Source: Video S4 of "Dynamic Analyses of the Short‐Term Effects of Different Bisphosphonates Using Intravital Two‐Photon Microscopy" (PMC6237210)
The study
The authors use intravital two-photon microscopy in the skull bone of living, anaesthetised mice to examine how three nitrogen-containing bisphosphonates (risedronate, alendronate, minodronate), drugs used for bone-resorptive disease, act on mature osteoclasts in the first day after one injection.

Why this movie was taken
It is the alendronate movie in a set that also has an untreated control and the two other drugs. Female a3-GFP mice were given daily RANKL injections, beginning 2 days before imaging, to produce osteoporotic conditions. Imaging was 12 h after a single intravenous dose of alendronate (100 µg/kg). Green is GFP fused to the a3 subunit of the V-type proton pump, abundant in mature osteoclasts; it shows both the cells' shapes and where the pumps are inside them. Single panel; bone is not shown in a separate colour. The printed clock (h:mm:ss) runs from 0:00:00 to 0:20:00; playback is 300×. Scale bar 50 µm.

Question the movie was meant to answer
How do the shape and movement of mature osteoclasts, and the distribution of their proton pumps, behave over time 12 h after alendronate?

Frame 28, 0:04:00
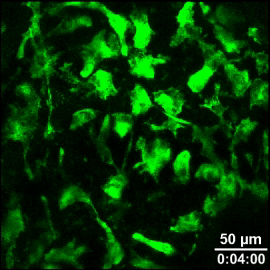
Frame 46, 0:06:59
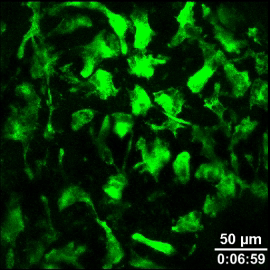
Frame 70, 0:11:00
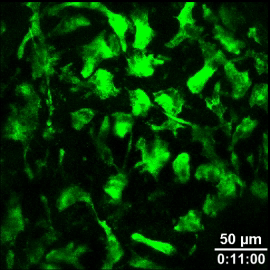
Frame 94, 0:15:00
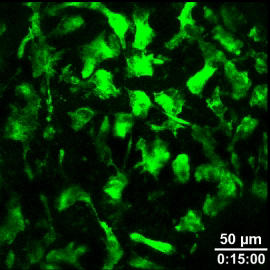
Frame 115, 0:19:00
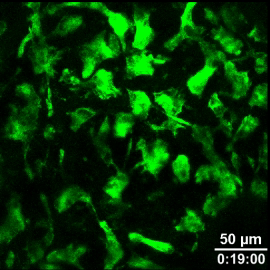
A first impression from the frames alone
The neck of a two-bodied osteoclast thins and the lower body gains a blunt, a3-rich end. Seen: the neck is thick and continuous at the start, becomes dim and threadlike near the upper body between about 4 and 9 min, and the lower body then ends in a bright blunt cap. A faint strand remains at the end. Known: in other work RANKL-stimulated osteoclasts can divide into osteomorphs. Inference: this could be an early or stalled fission, with pump-bearing membrane drawn into one daughter. One-sided retraction or the neck tilting out of focus could look the same.

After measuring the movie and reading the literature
A thin link between osteoclast bodies fades
In a living mouse skull 12 h after alendronate, one thin strand between two parts of what looks like one osteoclast dims by about half in 10 min and the lower part's end turns blunt and bright, but it is not seen to break, similar fading occurs in thin strands of untreated cells, and ordinary pulling-in of a process explains it best.

Two a3-rich bodies near the lower edge of the field are joined by a strand. Is this an osteoclast dividing, or a process being pulled in? The deciding tests, nuclei, depth and photobleaching, cannot be run here, and the one strand in question does not break.

What is seen. The movie has 21 real time points, one a minute. The strand is threadlike from the first frame; the 'thick neck' was the tapered top of the lower body. Its width stays near 3 µm, so only brightness can be followed. This halves in 10 min and then levels off. Most of the loss is beside the lower body, by about three quarters; nearer the upper body the summed signal holds, although its peak drops by a quarter. The lower body's shoulder becomes blunt and gains 49%. A weak strand remains at 20 min. Drift and bleaching are too small to explain this.

How unusual is it? Not very. Three of 24 thin strands in this field fade at least this much somewhere, and so do 3 of 20 in the untreated field, 1 of 40 after risedronate and 1 of 13 after minodronate (cut-off 0.4, target 0.35). That search counts fading, not scission, and includes thin moving edges. It gives no support for a drug effect.

What it may mean (untested). The shoulder gains more than twice what the neck loses and rises again after the neck has levelled off, so drainage of the neck alone cannot make the cap. Local retraction or contraction is the simplest reading. One strand at upper left of this field beads, parts at about 15 min and recoils into a stub, and one bridge after risedronate forms and then parts; either could be retraction or fission. A tilt of the strand's lower end out of focus, or stretching as the upper body shifts, also remains possible.

Against the literature. Jansen and colleagues saw cultured osteoclasts form compartments joined by thin tubes that lengthen and break. McDonald and colleagues saw fission in living bone under RANKL, and process retraction within 20 min. Fission here would be a case of that known kind. The source paper speaks only of greater motility and altered pump location; Fig. 2C shows this cell at time zero, outside its enlarged box. Supplementary Figure 1, at 24 h, could not be opened.

Verdict: real dimming and blunting in one cell, partly misdescribed, common in kind, cause unproved.

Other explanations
1. Early or stalled fission (about 18%). For: two bodies, thin bridge, RANKL-treated mouse; Jansen 2012 describes this geometry. Against: 0 of 1 breaks in 20 min, no clear migration apart, no nuclei seen, and equally strong strand fading in untreated cells (which also received RANKL, so this does not exclude fission).
2. Tilt or small focus change (about 17%). For: no z information; reference structures change in different directions (rod -10%, left cell -6%, faint structures on the right up to +20%, whole cell +7%). Against: nearby sharpness is steady (Laplacian variance 130 to 138), and the two halves of one strand behave differently. A tilt of the lower end alone is not excluded.
3. Pumps moved from neck into cap as sole source (about 5%). For: both change in the first 10 min. Against: neck loses 2,531 units, shoulder gains 5,853, upper body gains 5,810; shoulder rises again (1.31 to 1.49 after 15 min) with little further neck loss (0.54 to 0.52). Even if all neck loss went there, it gives 43% of the gain.
4. Bleaching, drift or display change: not the main cause (mean field -3%, reference cells -6 to -10%).
5. Drug effect: not supported; strands below 0.5 are 4 of 24 after alendronate and 5 of 20 untreated. One field per condition.

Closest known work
Nearest: PMC3349023 (Jansen 2012, passages opened). Cultured osteoclasts form nucleated compartments joined by thin tubes up to 150 µm, which lengthen or shorten, often break, and the parts can fuse again. Same: geometry. Differs: in vitro, hours, compartments migrate apart, nuclei seen, break completed.
PMC7938889 (McDonald 2021, passages opened): intravital fission of RANKL-stimulated osteoclasts into osteomorphs, a 'retraction nanotube' in the in vitro movie, and process retraction within 20 min of RANKL. Same: RANKL, living bone. Differs: 3D, two reporters, completed fission, tibia, no pump label.
PMC5532409 (search opening only): micrometre-wide actin tubes bridging cultured human osteoclasts.
PMC5482982 (passages opened): osteoclasts move while resorbing; no bridge event in the passages read.
What is left as new: only that a3 pump signal was followed minute by minute in one such strand and its blunt end in living bone.

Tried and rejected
Measured narrowing: rejected, FWHM stays near 3 px. Sole neck-to-cap transfer: rejected by the signal budget. Bleaching, drift, frame repetition: checked. Drug-specific fading: two searches give no excess over untreated - lost ridge fraction 4.8% alendronate, 5.8% untreated, 3.7% risedronate, 2.8% minodronate; strands below 0.5: 4 of 24, 5 of 20, 2 of 40, 1 of 13. The first search was weak (missed the visible x=48 break). The second finds the target on its own and, given the path, scores the x=48 break 0.23 and the risedronate bridge 0.17-0.20; but the x=48 break is not among its lowest automatic hits, and it does not separate bridges from moving thin edges or one-ended processes, so it counts fading, not scission. Stable comparison: an untreated dumbbell neck kept its joining threshold (82 to 102, range 82-124); a risedronate dumbbell went from 44 to 28 without visibly parting, so a falling threshold alone is not scission. Upper-body segmentation merged with other objects or split at several times, so only the lower centroid from 4 min on is used. A check failed on an import.

